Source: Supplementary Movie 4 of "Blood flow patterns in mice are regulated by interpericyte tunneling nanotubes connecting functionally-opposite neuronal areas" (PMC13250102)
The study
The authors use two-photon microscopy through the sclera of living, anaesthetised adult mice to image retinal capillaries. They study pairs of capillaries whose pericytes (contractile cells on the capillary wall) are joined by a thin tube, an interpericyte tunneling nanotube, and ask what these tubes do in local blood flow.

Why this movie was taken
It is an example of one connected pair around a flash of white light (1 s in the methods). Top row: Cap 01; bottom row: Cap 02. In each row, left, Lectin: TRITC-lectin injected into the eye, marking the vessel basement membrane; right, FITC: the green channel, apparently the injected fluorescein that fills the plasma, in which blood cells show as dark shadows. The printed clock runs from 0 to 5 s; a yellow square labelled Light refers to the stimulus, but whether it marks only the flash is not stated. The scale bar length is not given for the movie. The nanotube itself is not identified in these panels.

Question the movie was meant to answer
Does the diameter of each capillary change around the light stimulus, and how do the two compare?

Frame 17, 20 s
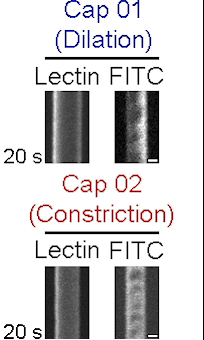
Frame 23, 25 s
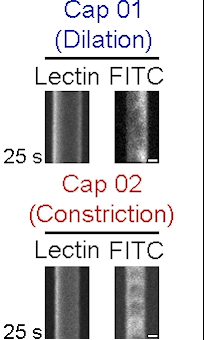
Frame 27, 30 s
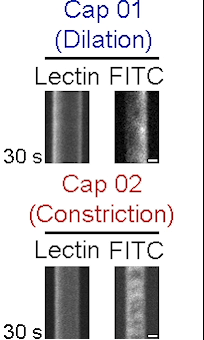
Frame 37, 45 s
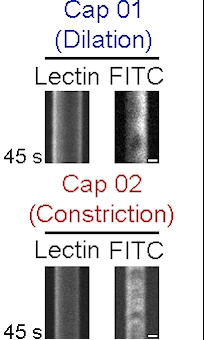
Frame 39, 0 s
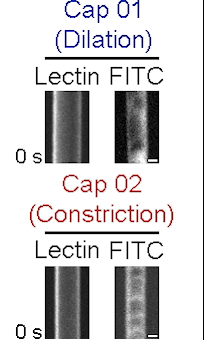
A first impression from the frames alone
Cap 02 narrows before Cap 01 widens, so the pair shifts in opposite directions but not at the same moment. Seen: Cap 02's walls creep inward from about 20 s and its plasma column is about 3-4% narrower by 25 s. Cap 01 stays near baseline until about 30 s and is about 3% wider by 40-45 s. Inference: this order could mean a delayed signal between the pericytes. It could also mean passive hydraulics: if the two capillaries share a feeding branch, tightening one raises pressure in the other and stretches it, with no relaxation of its pericyte. Both shifts are near the measurement limit, and drift of the optical plane could mimic them. Onset times are known only to about one image step.

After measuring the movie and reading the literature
Two linked capillaries: order of response unresolved
In the one recording of one linked pair, one capillary ends about 3% wider and its partner about 1-3% narrower, but which moves first depends on the dye and the edge rule, and the source paper already reports opposite changes and unequal response times.

The tests that would decide this finding could not be run: there are no repeat flashes, dark diameter trials, stacks, pericyte calcium or feeder map for this pair. The movie is one trial of one pair, 19 images doubled and looped five times.

A capillary about 6 um wide that changes by 3% moves its walls by a fifth of a micrometre. I fitted both walls of each vessel to sub-pixel precision; synthetic 3% stretches were recovered to within about 0.6 percentage points.

Opposite end-states are present in this pair. Cap 01's lectin outline ends 3.4% wider, though its plasma column does not confirm this. Cap 02's outline ends 1.4% narrower and its plasma column about 3% narrower. With the 2-um bar these are 0.1-0.25 um, below the authors' 0.3-um criterion.

The order is unresolved. Cap 02's lectin outline seems to shrink from the first images while its walls lose a third of their brightness. Its plasma column drops only at 22.5-27.5 s. Cap 01's outer edge turns upward near 12.5 s, yet the distance between its wall peaks stays flat until about 27.5 s. Cap 02 leads in all lectin resamples; with plasma it leads in 5% by half-time and 73% by hinge. That resampling covers scan-line noise only. I infer slow drift of the optical plane in the Cap 02 lectin channel, but neither dimming nor blur reproduced the narrowing, so the mechanism is untested. A late fall in Cap 02 blood-cell shadows suggests that part of its change is real.

The source paper already covers the secure part. Its legend calls the changes simultaneous and opposite, and Fig. 3H plots them for 30 capillaries: the faster vessels reach their first trough within about 5 s of light, and the slower ones peak near 25 s, although they begin rising early. This fits the reader a little. Supplementary Fig. 6A, B says that slower capillaries respond first, the reverse order, probably for flux. The Discussion offers unequal calcium handling.

A delayed pericyte signal and passive stretch both rest on the order, so neither is supported here. Shared feeding is uncommon in the paper's sample, with 87% of pairs on different feeders, but this pair's feeder is not shown and my timing does not exclude it.

What is left is a narrow question for the existing source data: across pairs, do plasma-column diameter and blood-cell response run in opposite orders? This single recording does not answer it.

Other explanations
1. True early constriction of Cap 02, later dilation of Cap 01: about 25%. For: lectin half-times 10 vs 25 s; FITC hinge 73%; Cap 01 peak-to-peak flat to 27.5 s; mean faster trace in Fig. 3H reaches about -2.5% by 13 s while the slower peaks near 25 s (read by eye). Against: lectin narrowing seems to start before light; FITC half-time tie; in Fig. 3H the slower trace is already slightly positive at 10-15 s; response times in Supplementary Fig. 6 run the other way.
2. Passive hydraulics through a shared feeder: about 5%, a special case of 1, untested. For: cortex work models flow steal near dilated capillaries (PMC9547063). Against: 87% of connected pairs in the paper have different feeders; the feeder of this pair is not shown. My timing does not exclude it.
3. Focus drift or motion gives the whole result, sizes and order: about 30%, inside the 65% above. For: Cap 01 walls dim about 20% at 10 s just after the light with a width dip; single-wall shifts; sub-raw-pixel changes. Against: opposite signs; both FITC edges of Cap 02 move inward; blood-cell shadows in Cap 02 average about 4.2 per panel in images 1-11 and 2.8 in images 12-19 (counts; split chosen after seeing the FITC step, no test run), which fits a real late change in that vessel; the paper's averages agree in sign.
4. Separate, non-simultaneous scans of the two vessels: wobble correlation was inconclusive. If so, cross-vessel timing is weaker still.

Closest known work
Nearest, opened: PMC13250102 (source): same opposite diameter changes and unequal response times; what is left is only whether diameter order within a pair differs from the published response-time order, which 1 trial cannot show.
PMC8851476 (opened, passages): nanotube pairs and light responses in glaucoma; no constrict-then-dilate order in the passages read.
PMC10953087 (opened, passages): review noting that capillary diameter changes sit at the limit of light microscopy; not about pairs.
PMC9547063 (opened, passages): pericyte ablation dilates capillaries and flow steal is modelled in cortex; no light, no nanotube pairs.
PMC5019460, PMC7571285 (abstract openings in search only): flicker responses of small human retinal vessels; local versus global dilation in artificial networks.
The 2020 paper first reporting opposite responses of connected pairs is cited in the review file but did not appear in the search; not read.

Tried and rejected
Five movie repeats as replicates: they are loops of the same 19 images. Peak-to-peak width in a check: quantised to whole pixels; the smooth spline version in a check is kept and reported, including where it favours the reader. Cap 01 FITC half-maximum: dim edge fails. Fixed-threshold lectin widths: track right-wall brightness (rho 0.93-0.99). Blood-cell shadow counts: 1-6 per panel; a late fall in Cap 02 is suggestive only. Wobble correlation for simultaneous scanning: inconclusive. Dimming or blur as the drift mechanism: not reproduced. My first draft called the finding an artefact and said that Cap 01 clearly rises before 30 s; both were too strong.

